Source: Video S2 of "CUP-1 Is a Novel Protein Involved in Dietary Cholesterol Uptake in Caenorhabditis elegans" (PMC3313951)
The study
Worms cannot make sterols and must get them from their surroundings. The authors study a previously uncharacterised transmembrane protein with predicted cholesterol-binding motifs, comparing wild-type worms with a deletion mutant under normal and low cholesterol.

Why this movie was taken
It is part of the locomotion tests. After a title card, two panels are shown side by side: N2 (wild type) left, cup-1(gk245) right; gk245 deletes the promoter and first exon. Both were grown in low-cholesterol conditions (no cholesterol added, only traces, mainly from agar) and filmed on plates without food. According to the methods, twenty worms were placed in a 12 cm² area bordered by filter paper soaked in copper chloride and filmed through a stereomicroscope at 3 frames per second for 8-10 min. No fluorescent marker; worms appear as small dark lines. Playback is sped up 5 times. No clock or scale bar is visible in the frames supplied.

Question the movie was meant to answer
How does the crawling of cup-1(gk245) worms compare with that of wild-type worms when both are grown in low cholesterol and filmed without food?

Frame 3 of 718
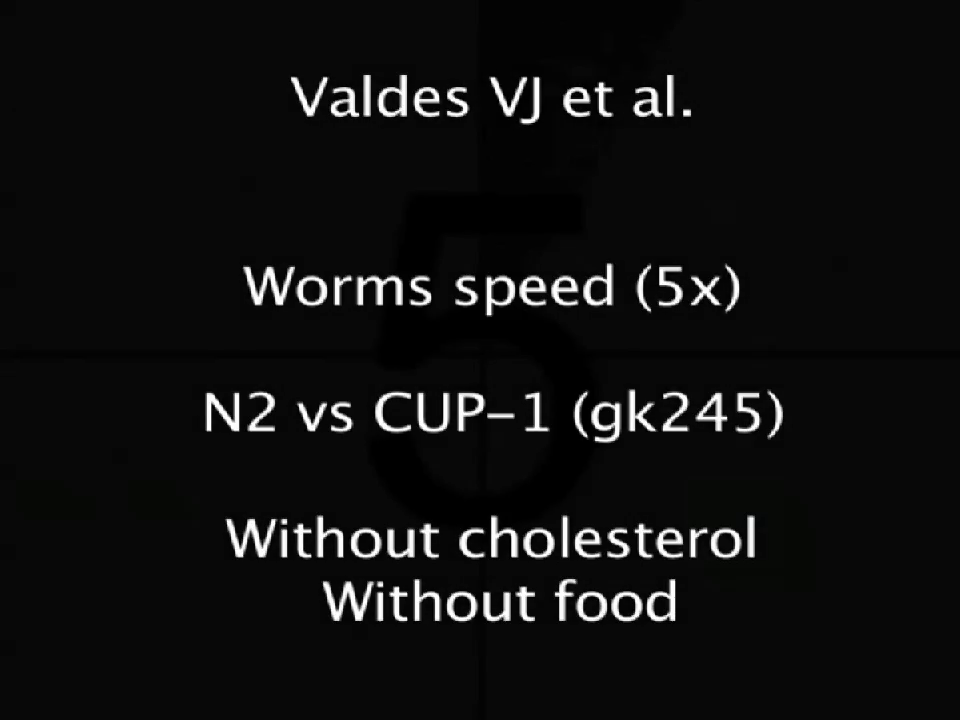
The system is a crawling worm, *C. elegans*, whose body-wall muscles contract alternately on the dorsal and ventral sides. Excitatory cholinergic and inhibitory GABAergic motor neurons drive this bending wave along the body, and the worm moves forward by pushing against the agar. In other studies, worms on bacteria slow down through dopamine signalling; off food that brake is missing, so they crawl faster and at first search locally with frequent reversals and turns. The copper border is aversive to sensory neurons such as ASH and should keep the worms inside the arena.

Worms cannot synthesise sterols. They take up dietary cholesterol, distribute it to tissues, and use small amounts for hormones such as dafachronic acids and probably in some membranes. CUP-1, with its predicted cholesterol-binding motifs, could contribute to uptake or distribution. If so, gk245 worms raised on traces of sterol might have too little in neurons or muscle, and their crawling would reveal it. A difference under this one condition could also come from altered development, body size or food sensing.

No worm is visible yet: the title card only names the two strains and the conditions, without cholesterol or food, at 5x speed. Neither strain's locomotion can be judged.

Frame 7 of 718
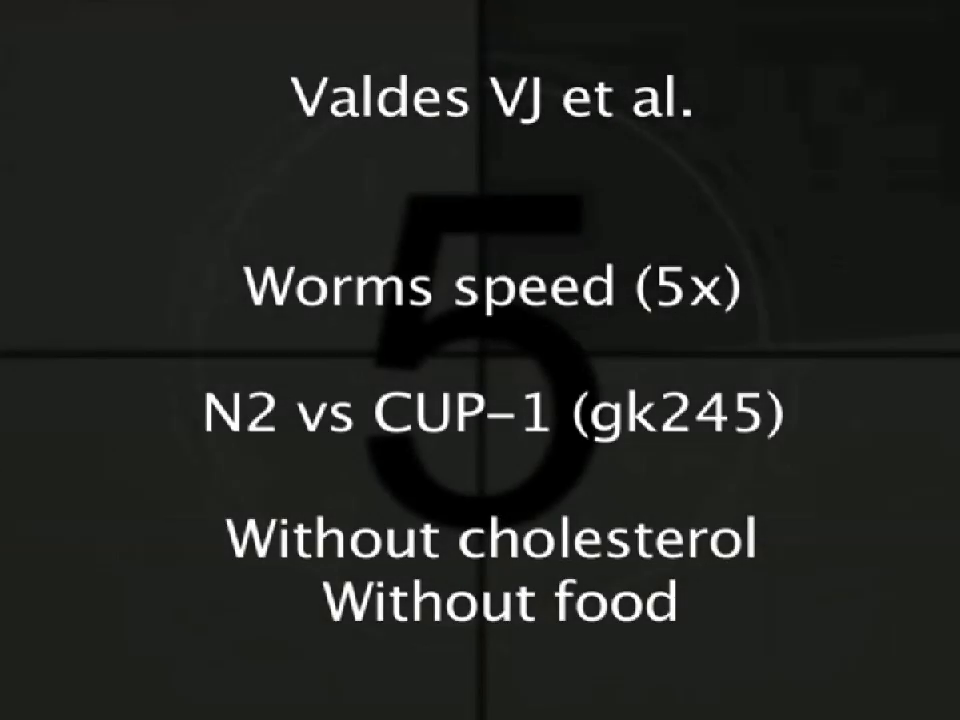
Neither strain is on view yet, so the worms' behaviour has not been sampled: the title card continues over a countdown graphic, and nothing that changes here is biological. The interval neither supports nor weakens the idea that gk245 worms lack sterol in nerve or muscle.

The 5x label does matter for reading the crawling to come. In other studies, wild-type adults off food advance roughly 0.1–0.3 mm per second and make a body bend every couple of seconds or faster. At 3 recorded frames per second, a bending cycle would be caught in only a few images, so the movie should report displacement, pauses and reversals better than the fine shape of the muscle wave. A slow mutant could therefore bend less often, bend normally but gain less ground per bend, or stop and reverse more; net travel alone would not separate these.

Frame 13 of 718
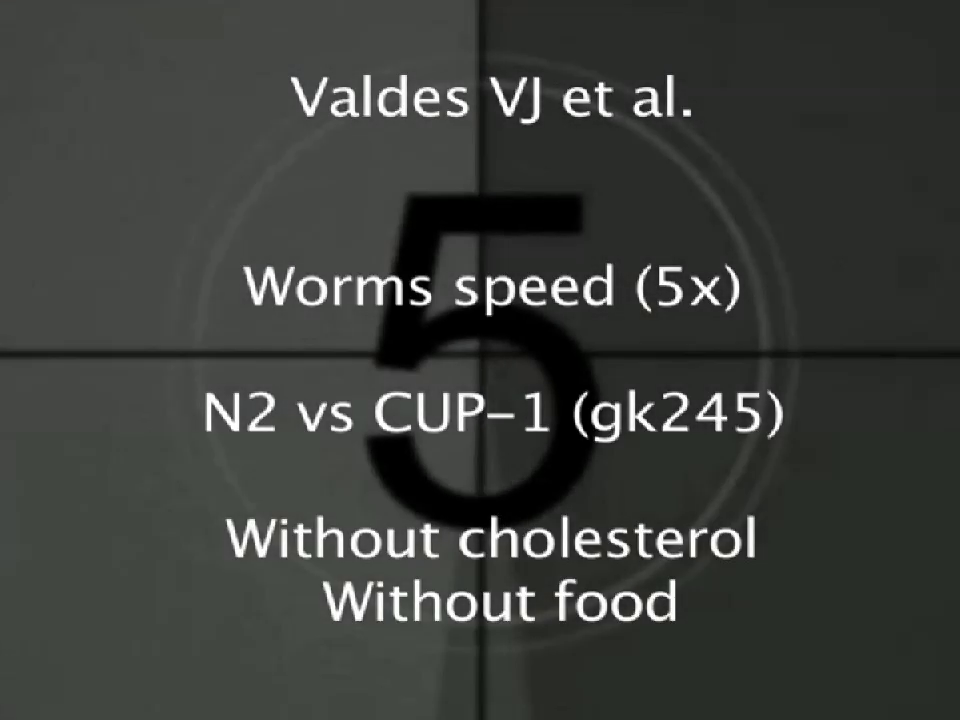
Neither strain has come into view: the title card and its countdown continue, so the worms' crawling is still unsampled and the comparison stands where it did.

The wording "without cholesterol, without food" joins two conditions that act on the worm over very different times. Sterol scarcity is a matter of growth history: in other studies, worms draw on sterol supplied by the mother and on traces in the medium, so shortage builds up over days, often showing most clearly in the next generation. Absence of food acts within minutes, through sensory neurons and the circuits that set crawling speed and turning. Any steady difference between the strains would therefore probably reflect a state the worms brought to the plate, whereas a difference that grew during filming would point more to their response to losing food. Without a cholesterol-fed pair alongside, this movie alone cannot show that low sterol is the cause.

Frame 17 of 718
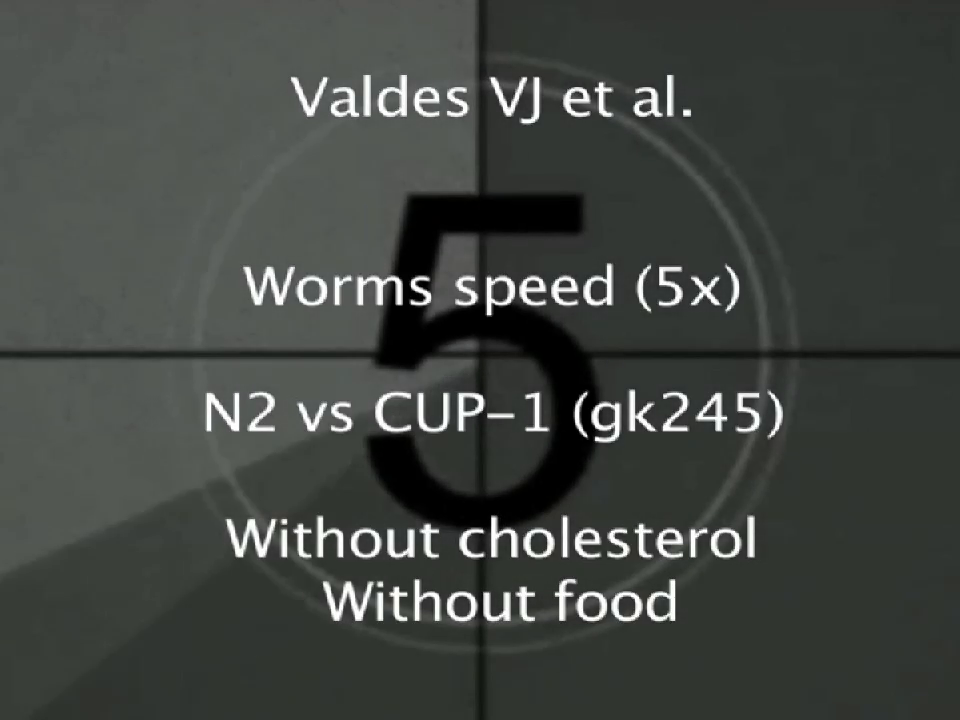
Neither strain's worms are on view yet. The title card and its countdown simply continue, so there is still no evidence about how gk245 worms crawl compared with N2.

The card names a single allele, which limits what the crawling can say about the protein. Losing the promoter and first exon should remove most or all CUP-1, though a downstream start could probably still yield some shortened product. With one allele and no rescued strain announced, a slower mutant panel would fit a requirement for CUP-1 but could not exclude a linked background mutation.

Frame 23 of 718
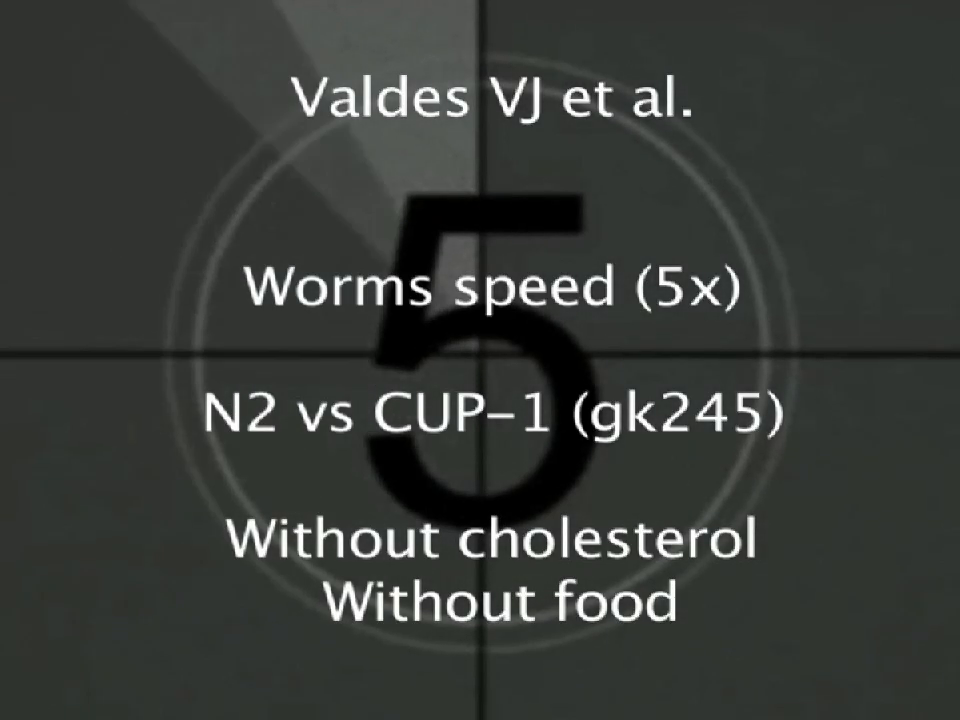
The worms of both strains remain out of view. The title card and its countdown run on, so this interval says nothing about how N2 or gk245 animals crawl, and the sterol-shortage idea is neither strengthened nor weakened.

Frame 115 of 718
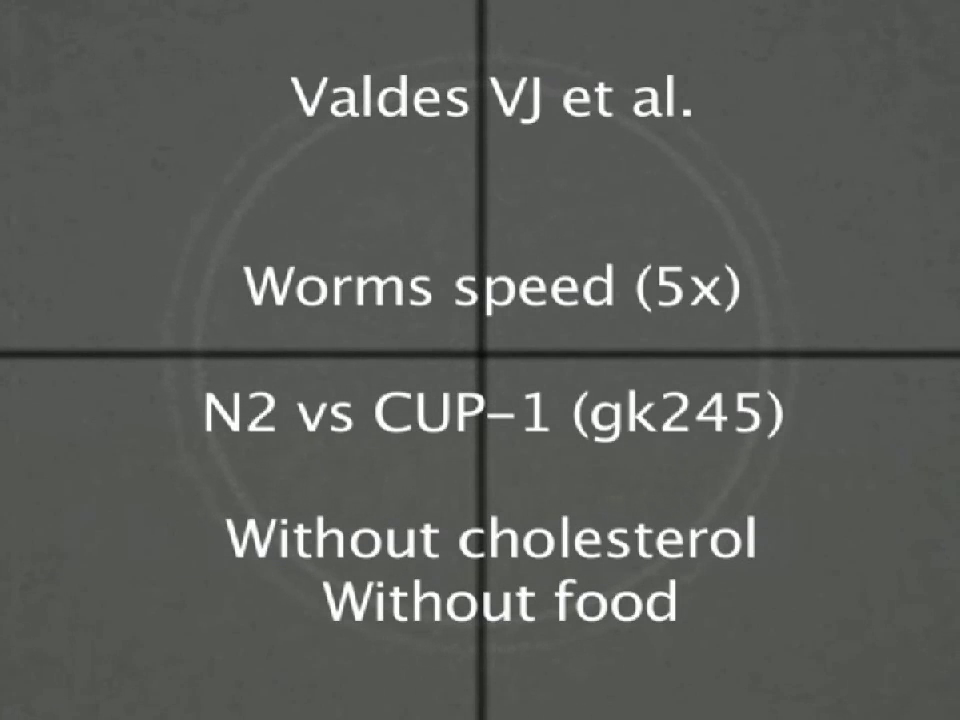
Neither N2 nor gk245 worms have come into view. The countdown has run out but the title card stays up, so there is still no evidence about either strain's crawling, and the sterol-shortage idea stands where it did.

One point will matter once the worms appear. In other studies, worms taken off bacteria search locally, with many reversals and sharp turns, for roughly 15 minutes and then switch to long, straighter runs. A recording of 8–10 minutes could fall within the first phase or straddle the switch, depending on how long the animals had been off food, which neither the card nor the background states. If the two strains were at different points in that sequence, gk245 worms could gain less or more ground than N2 without any defect in muscle or motor neurons.

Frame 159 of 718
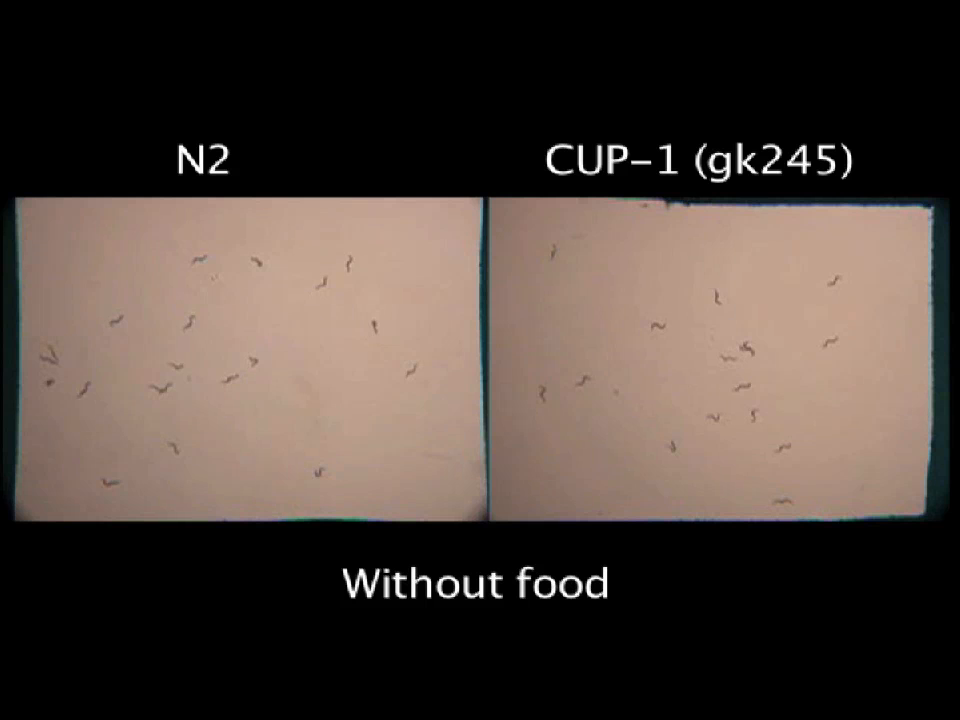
Both strains are now on the agar, and the gk245 worms hold the same kind of S-shaped posture as N2. Most animals in each panel show one or two alternating bends, so low-sterol mutants can still contract dorsal and ventral body-wall muscles out of phase. This argues against gross paralysis or a collapse of the motor pattern, but a still posture says nothing about how fast the wave travels.

The strains look similar in body length, with the mutants at most about a tenth shorter if both panels share one magnification. That weakens, without excluding, a large size difference as an explanation for any speed difference. If each panel were the whole 12 cm² arena the worms would be about 2 mm long, too long for normal adults, so the view is probably only part of the arena and distances are best read in body lengths. A few worms in both panels are sharply folded, possibly in the deep turns of local search.

About 20 N2 are scattered widely, whereas about 16 mutants are in view and several sit close together near the middle. This could reflect slower dispersal, but equally where they were placed. Speed cannot yet be compared, because this is the first view of the animals.

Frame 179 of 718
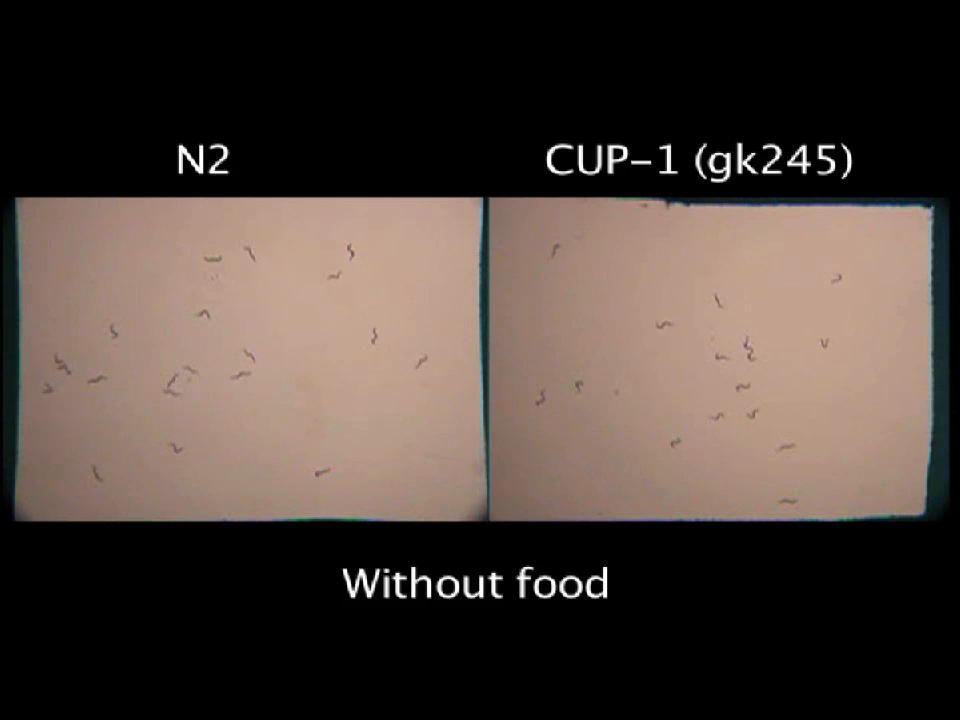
The gk245 worms are gaining much less ground than N2, although they are still bending. Over this short interval most N2 animals crawl roughly half to a full body length along steady paths, while many mutants advance a quarter of a body length or so and several stay almost in place.

The mutants are not paralysed: one near the right side of its arena folds from an S into a V, and others shift their bends, so motor neurons still activate body-wall muscle. Their waves probably travel more slowly, or their bends are interrupted by pauses and brief reversals; the interval is too short to tell these apart. Weak sterol supply to nerve or muscle would fit, as would reduced arousal off food.

Two tightly folded N2 worms open out, and one of them crawls off, supporting the idea of deep turns. The central gk245 group hardly disperses, consistent with slow crawling, though its initial placement remains unknown.

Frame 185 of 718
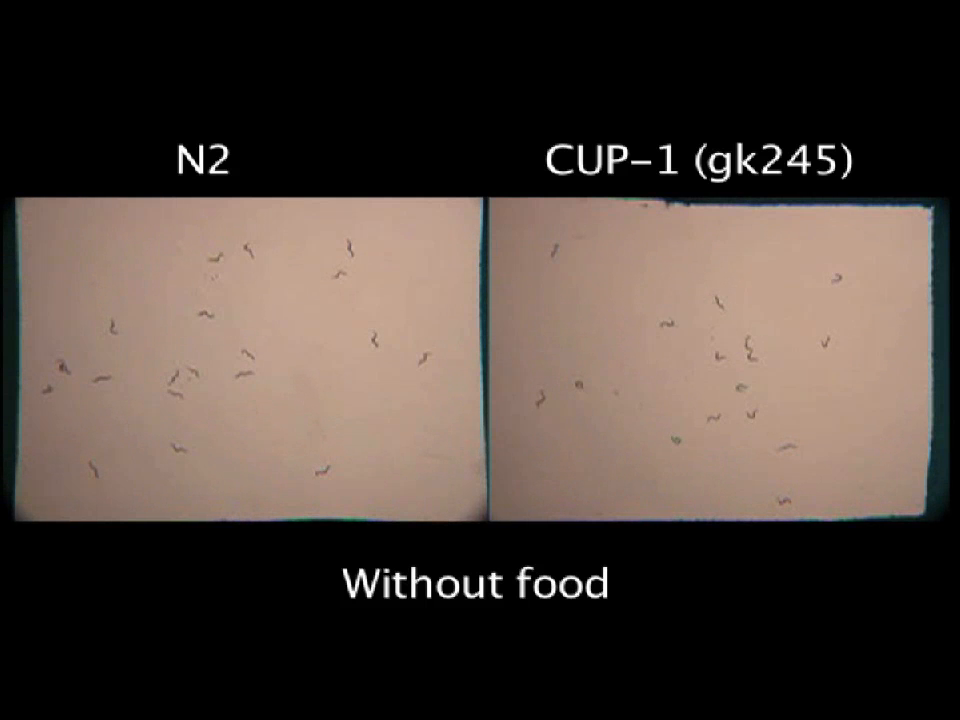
Three gk245 worms curl into tight loops during this interval, one near the left side of the arena, one below the central group and one within it, while no N2 animal clearly does the same. A loop this closed needs strong muscle contraction along one side of the body, so these mutants can still bend deeply, which argues against simple muscle weakness.

The loops could be omega turns, which in other studies redirect worms during local search and often follow a reversal. They could also be coiling from poorly balanced dorsal and ventral drive. Whether the animals open onto a new heading should help tell these apart; three cases are too few to call a strain difference.

The typical N2 worm advances about a sixth of a body length, whereas the typical mutant gains less than a tenth. Turning without travel therefore probably adds to the mutants' low progress, alongside slow or paused waves, but the link to sterol remains untested here.

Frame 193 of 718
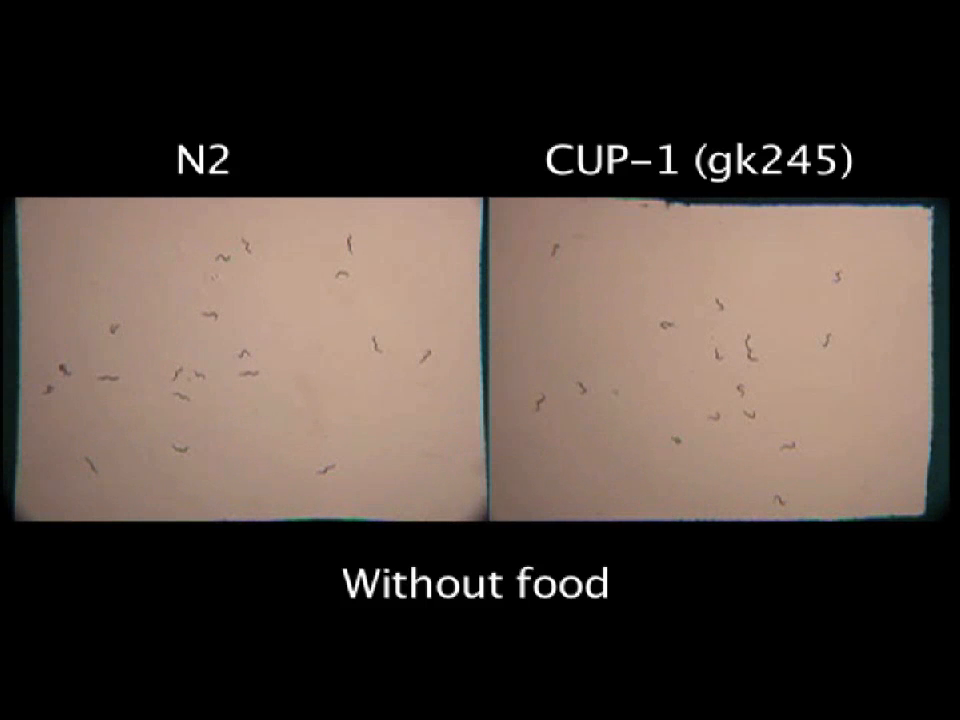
The gk245 worms can release a deep bend as well as make one. The looped mutant near the left side of its arena unrolls into an open bend, and the one within the central group partly opens, leaving a free end. The loop below the central group stays curled, while a fourth animal to the left of the group closes into a new loop. Reversible loops fit omega turns better than locked contraction of one side, but head and tail cannot be told apart, so a new heading is not shown.

An N2 worm on the left of its arena also curls tightly, so the earlier hint that looping belonged to the mutants weakens. Both strains probably run local-search turns.

The gap in travel persists: many N2 worms advance about a quarter to a third of a body length, while the typical mutant gains about a tenth, several changing bend with little net movement. One mutant near the lower edge does keep up, so the deficit varies between animals. Slow or interrupted waves remain the likelier explanation; a sterol cause is untested.

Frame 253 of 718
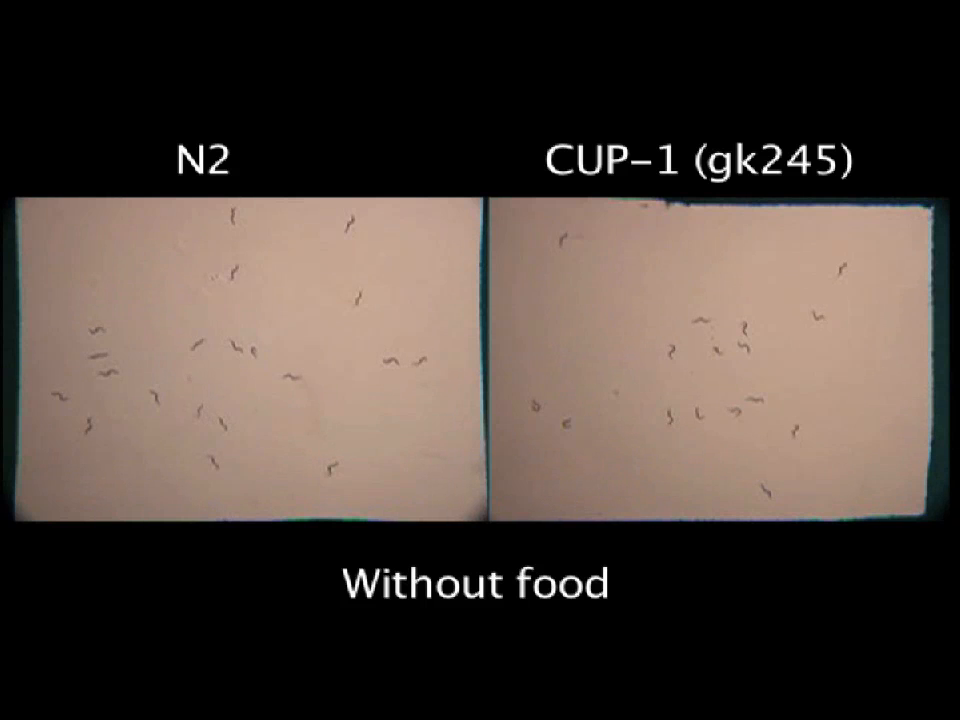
The N2 worms keep converting bending waves into travel, while gk245 worms still gain less ground over this longer interval. Following individuals, the typical N2 worm ends about one and a half body lengths away and the fastest about two and a half, whereas most mutants shift about one or less and one in the central group ends almost where it began. Touching animals in that group have come apart, but the group is no wider than before and still occupies the middle of the arena, well away from the copper, so border avoidance is unlikely to be what holds it there.

The mutant shortfall is not uniform: an animal on the left has travelled about two body lengths before hooking, while the one near the lower edge that kept pace earlier now moves less than one. Here the mutants are mostly slow rather than stopped: full stalls are as rare as in N2, and even their fastest stretches only match an ordinary N2 run. Slow propulsion therefore looks at least as important as pausing, though whether each bend is slower or simply gains less ground is not resolved. Deep bends continue to release, with the tightly curled N2 worms on the left and the hooked central mutant now open, which fits search turns; a sterol cause remains untested.

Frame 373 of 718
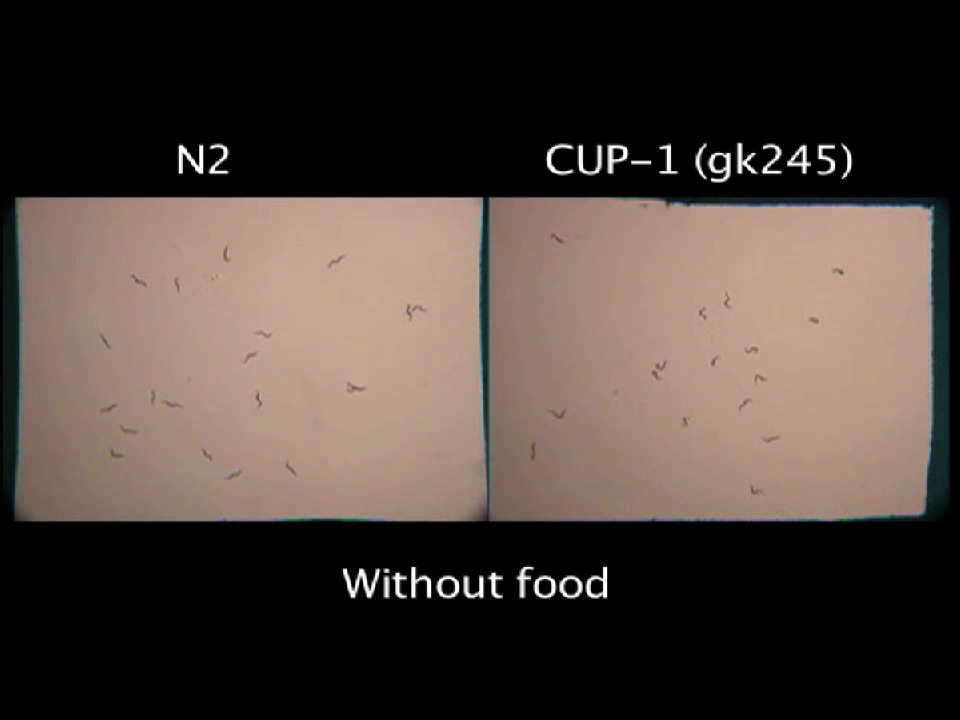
The gk245 worms remain poor at turning body bends into travel, even over this longer interval. Followed individually, the typical mutant ends about 0.7 body length from where it began, against about 2.5 for N2 worms, which have rearranged across much of their arena. Three outlying mutants, at the upper left and right side (two), never strayed more than about 0.7 body length, whereas the one near the lower edge crawled out about 1.4 and came back. Some mutants are therefore stalled or slow in place, and others lose ground gained by turning back.

The two right-hand mutants have gone from S or V shapes to compact bodies and, late in the interval, stay so almost without moving. This could be prolonged pausing in a tight bend, or poor alternation of dorsal and ventral drive. The two looped mutants on the left are now open and displaced, so coiling is not generally locked.

Two N2 worms unfold from deep bends within the closing moments, as in completed search turns. Near-complete stalls are now about three times as common in the mutants as in N2, so the deficit includes stalls on top of slower runs, though a sterol cause remains untested.

